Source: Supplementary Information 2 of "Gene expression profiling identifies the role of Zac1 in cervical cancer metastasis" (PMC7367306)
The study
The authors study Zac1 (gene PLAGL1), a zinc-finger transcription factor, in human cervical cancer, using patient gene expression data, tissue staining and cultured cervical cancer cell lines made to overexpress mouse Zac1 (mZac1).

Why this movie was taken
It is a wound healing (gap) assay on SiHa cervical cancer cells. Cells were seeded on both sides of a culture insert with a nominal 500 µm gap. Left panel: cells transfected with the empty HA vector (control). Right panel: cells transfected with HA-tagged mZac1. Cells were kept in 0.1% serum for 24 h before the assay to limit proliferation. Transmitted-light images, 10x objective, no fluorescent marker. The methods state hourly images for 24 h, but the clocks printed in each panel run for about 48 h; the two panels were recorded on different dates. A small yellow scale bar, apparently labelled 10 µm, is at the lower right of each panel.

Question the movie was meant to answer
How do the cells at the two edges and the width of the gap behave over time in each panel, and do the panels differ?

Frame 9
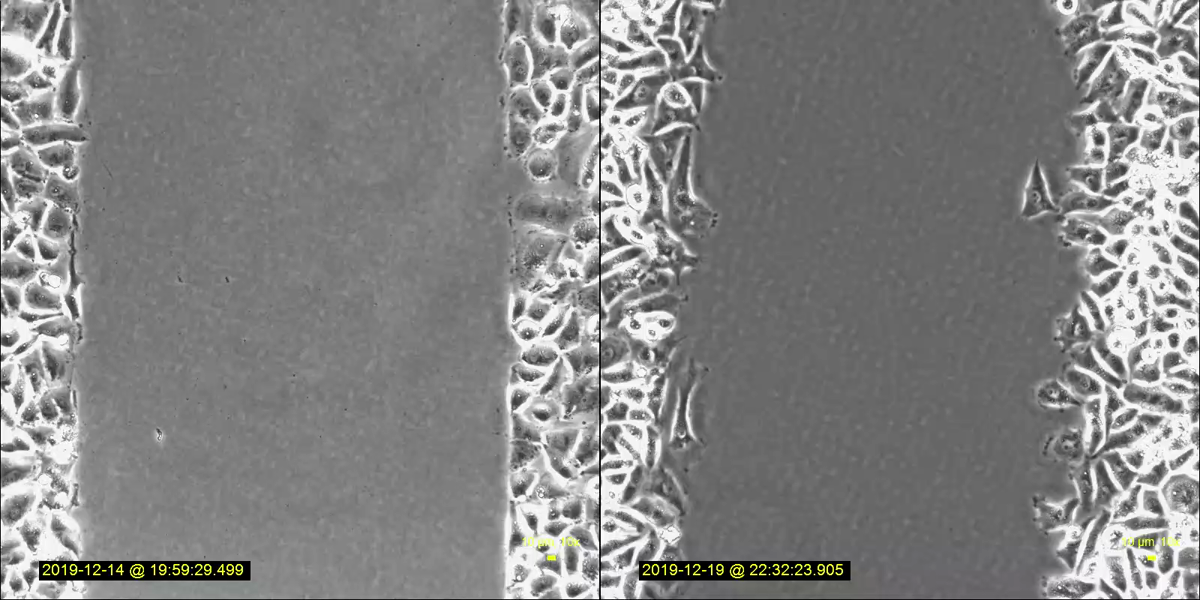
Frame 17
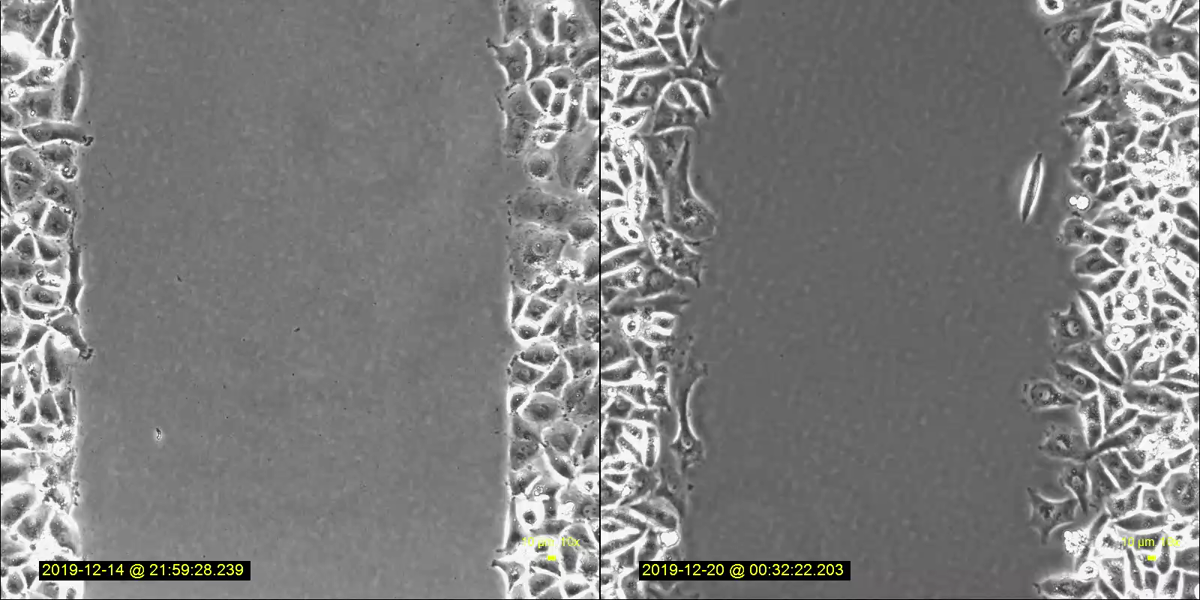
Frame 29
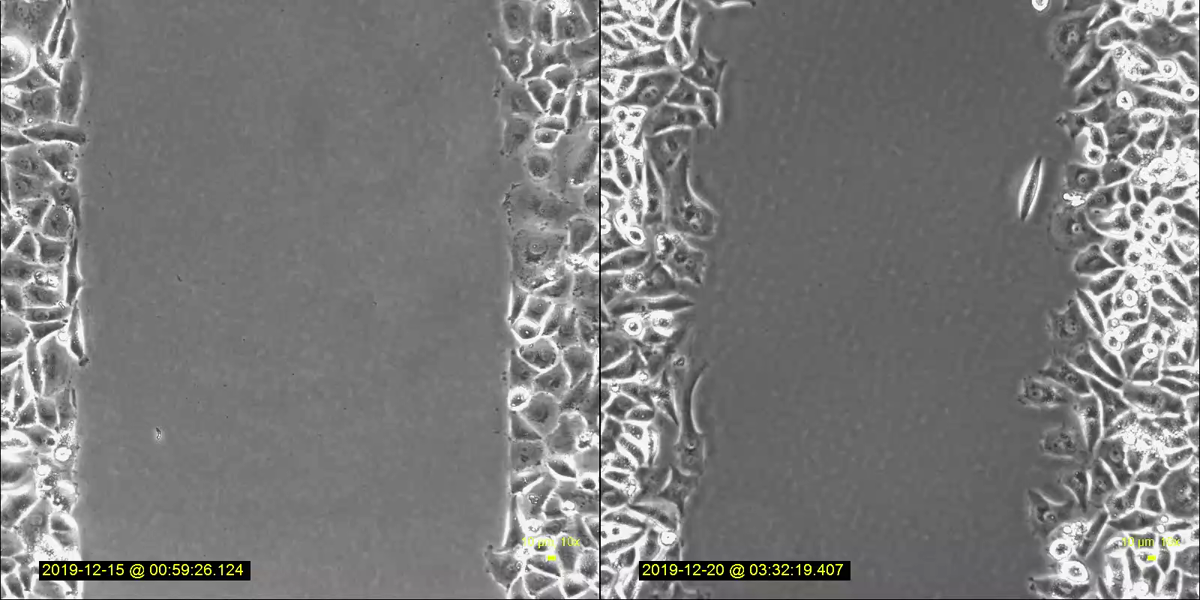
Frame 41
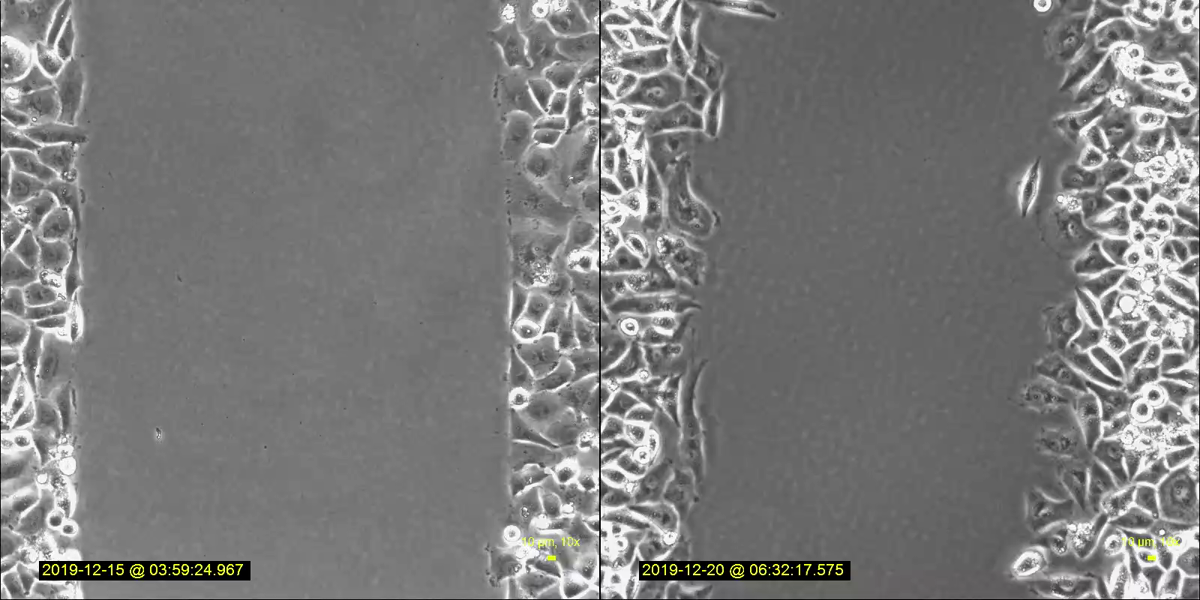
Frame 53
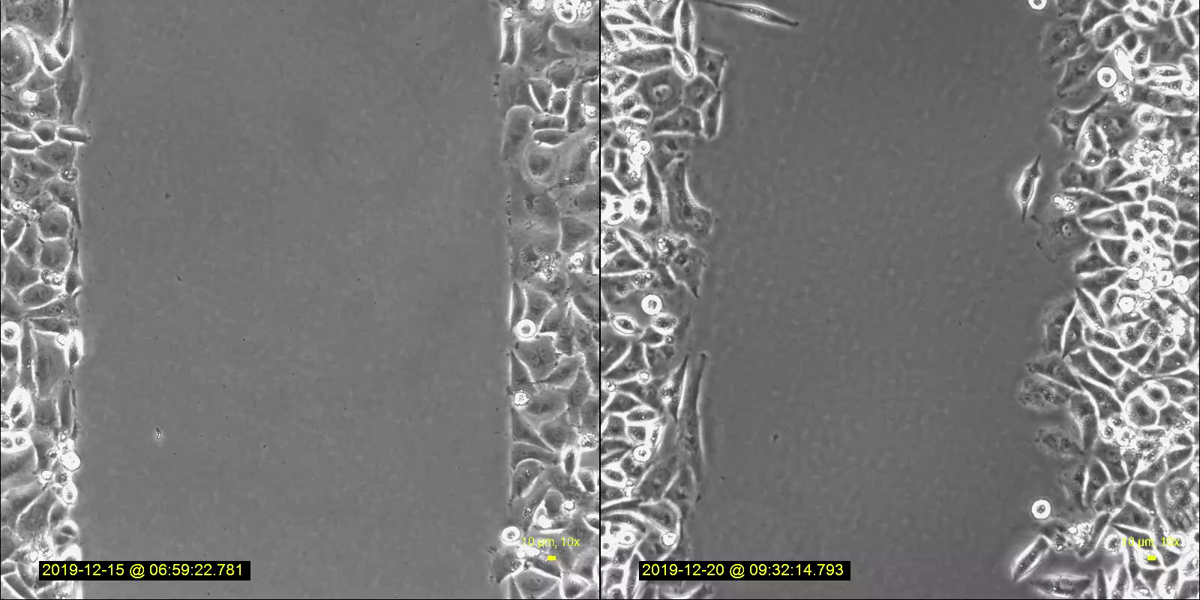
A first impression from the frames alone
A long-lived mZac1 edge cell moves its nucleus steadily into the gap and is never seen dividing. Seen: what looks like one thin, phase-dim cell with a clear nucleus can be followed near the border from about 2 h to 48 h. Its nucleus barely moves for about 10 h, then shifts gapward in nearly every later sample. By eye the total is roughly a fifth of the starting mZac1 gap. Each 3 h step is small, so the notes called this edge stalled or merely spreading. The long view shows slow, persistent body translocation. Neighbours round and divide around it, but no division of this cell was seen. Inference: it could be a non-cycling leader that anchors local advance. It could also be pushed from behind or be a senescent-like flat cell.

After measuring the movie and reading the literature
One undivided edge cell creeps into the gap
One flat cell at the edge of a cancer-cell sheet can be followed for 45 hours as its nucleus creeps over a fifth of the way across the gap without dividing, but stretches of the edge whose cells did divide also advanced, and nothing shows that this one cell leads the sheet.

First, what cannot be tested: whether this cell leads, is pushed or is arrested. That needs ablation, force, cell-cycle and HA measurements, and the movie has none. The only other movie, of CaSki cells, is too short.

The sighting itself is real, for one cell in one field. In all 46 hourly images from 3 h to 48 h, a flat cell on the right border of the mZac1 panel keeps one nucleus with nucleoli and never rounds up or divides. Its nucleus moves about 84 pixels gapward, 22% of the starting gap, roughly 110 µm if that gap is 500 µm. The field jumps between 0 and 1 h, before the track; afterwards the opposite border stays almost still, so drift does not explain it. The pause falls at about 12-21 h, not in the first ten hours.

Does it anchor local advance? All 8 of 8 stretches of this border advance. Against my ordinary reading, the target's stretch advanced most before 28 h (44 or 37 pixels by two thresholds; the others 8-32), and the cell moved about 44 pixels while three first-row neighbours moved 12-22. For it, the excess did not last: from 28 to 48 h that stretch ranked sixth or last of eight. All three neighbours divided at about 28-32 h, and their stretches kept advancing; two probable daughters moved at about 3 and 1.3 pixels per hour, against the target's 1.7-2. A second edge cell not seen to divide, the detached spindle, hardly advanced. So lack of division does not predict advance: one of two such cells moved.

Pushing is not shown either. Tissue directly behind mostly moved more slowly and did not correlate with the target (r = 0.02, n = 15), but the method underestimates motion. Only the denser right sheet advances, while the left border in the same dish does not; so crowding may contribute, and the advance should not be credited to mZac1 alone.

I favour an ordinary edge cell crawling behind its lamella (inferred, about 77%). Flat, dim cells appear along much of the front late, so flatness is not special, and an arrested state is untested.

The paper reports SiHa migration for the population, with stills to 24 h; the supplement pages viewed hold blots and expression data. The nearest paper opened describes flattened, cycle-delayed leaders at wound edges. What remains new is one cell's track, worth at most a labelled repeat.

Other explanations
1. Non-cycling leader that anchors local advance (8%). Needed test, ablation with cell-cycle and HA labels, cannot be run here. For: undivided at least 45 h; largest local advance of 8 stretches before h28. Against: no excess after h28; stretches whose edge cells divided still advanced; no obvious finger behind it; a second edge cell not seen dividing, the detached spindle, stayed almost still, so 1 of 2 undivided cells advanced.
2. Pushed from behind by a crowded sheet (9% as main cause). For: only the visibly denser right sheet advances; displacement falls from -39 px near the rim to -5 px at 140-200 px depth. Against: tissue directly behind mostly moves more slowly; no correlation with target speed (r = 0.02, n = 15; -0.06 with followers leading, -0.29 with target leading). The block method underestimates motion, so this is weak. No force measured.
3. Senescent-like or mZac1-arrested cell (5%). For: large, flat, undivided. Against: similar flat dim cells appear along much of the front late. Untestable without labels.
4. Drift, replacement or missed division (1%). Against: hourly continuity, nucleoli, static opposite front.

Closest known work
Nearest: PMC9091983 (opened), a commentary on Kozyrska et al. 2022 (original not opened). Same: flattened cells at a wound edge, where p53/p21 cell-cycle delay makes leaders. Differs: molecular markers and manipulation there; one unlabelled carcinoma cell here.
PMC6110746 (opened, passages): followers pull on future leaders. Same: edge cells and followers. Differs: forces measured; no follower correlation found here.
PMC7996888 (opened, passages): phase-contrast wound-edge pseudo-particle tracking. Same: edge tracking. Differs: edge points, not a nucleus.
PMC5990758 (abstract opening only): collective migration with proliferation inhibited. Same: advance without division. Differs: sheet velocity fields.
PMC7367306 (source, opened): SiHa migration at population level.
Left as new: only the track of one SiHa edge cell in one mZac1 field.

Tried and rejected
First front segmentation failed (mask erased at border); fixed and checked by overlay. First nuclear track sat about 7-10 px off the nucleus; re-seeded and run both ways. A control-panel speck as a drift test failed (poor correlation). Fixed-pattern texture in the gap registers near zero shift at most sampled hours but may belong to the camera, so it is not relied on. Cell C, at about (1075,325), gets lost behind spindle-shaped cells at h10-14 and is not counted. dA is a cell behind the front and E loses its nucleus late; neither is used as a rate. The spindle was checked at 2 h steps only, so its identity and lack of division are likely, not proven. My earlier claim that the target stretch merely caught up was too simple: the 8-stretch test shows an early excess. Searches for Zac1 single-cell migration and cell-cycle state at margins gave no closer case.

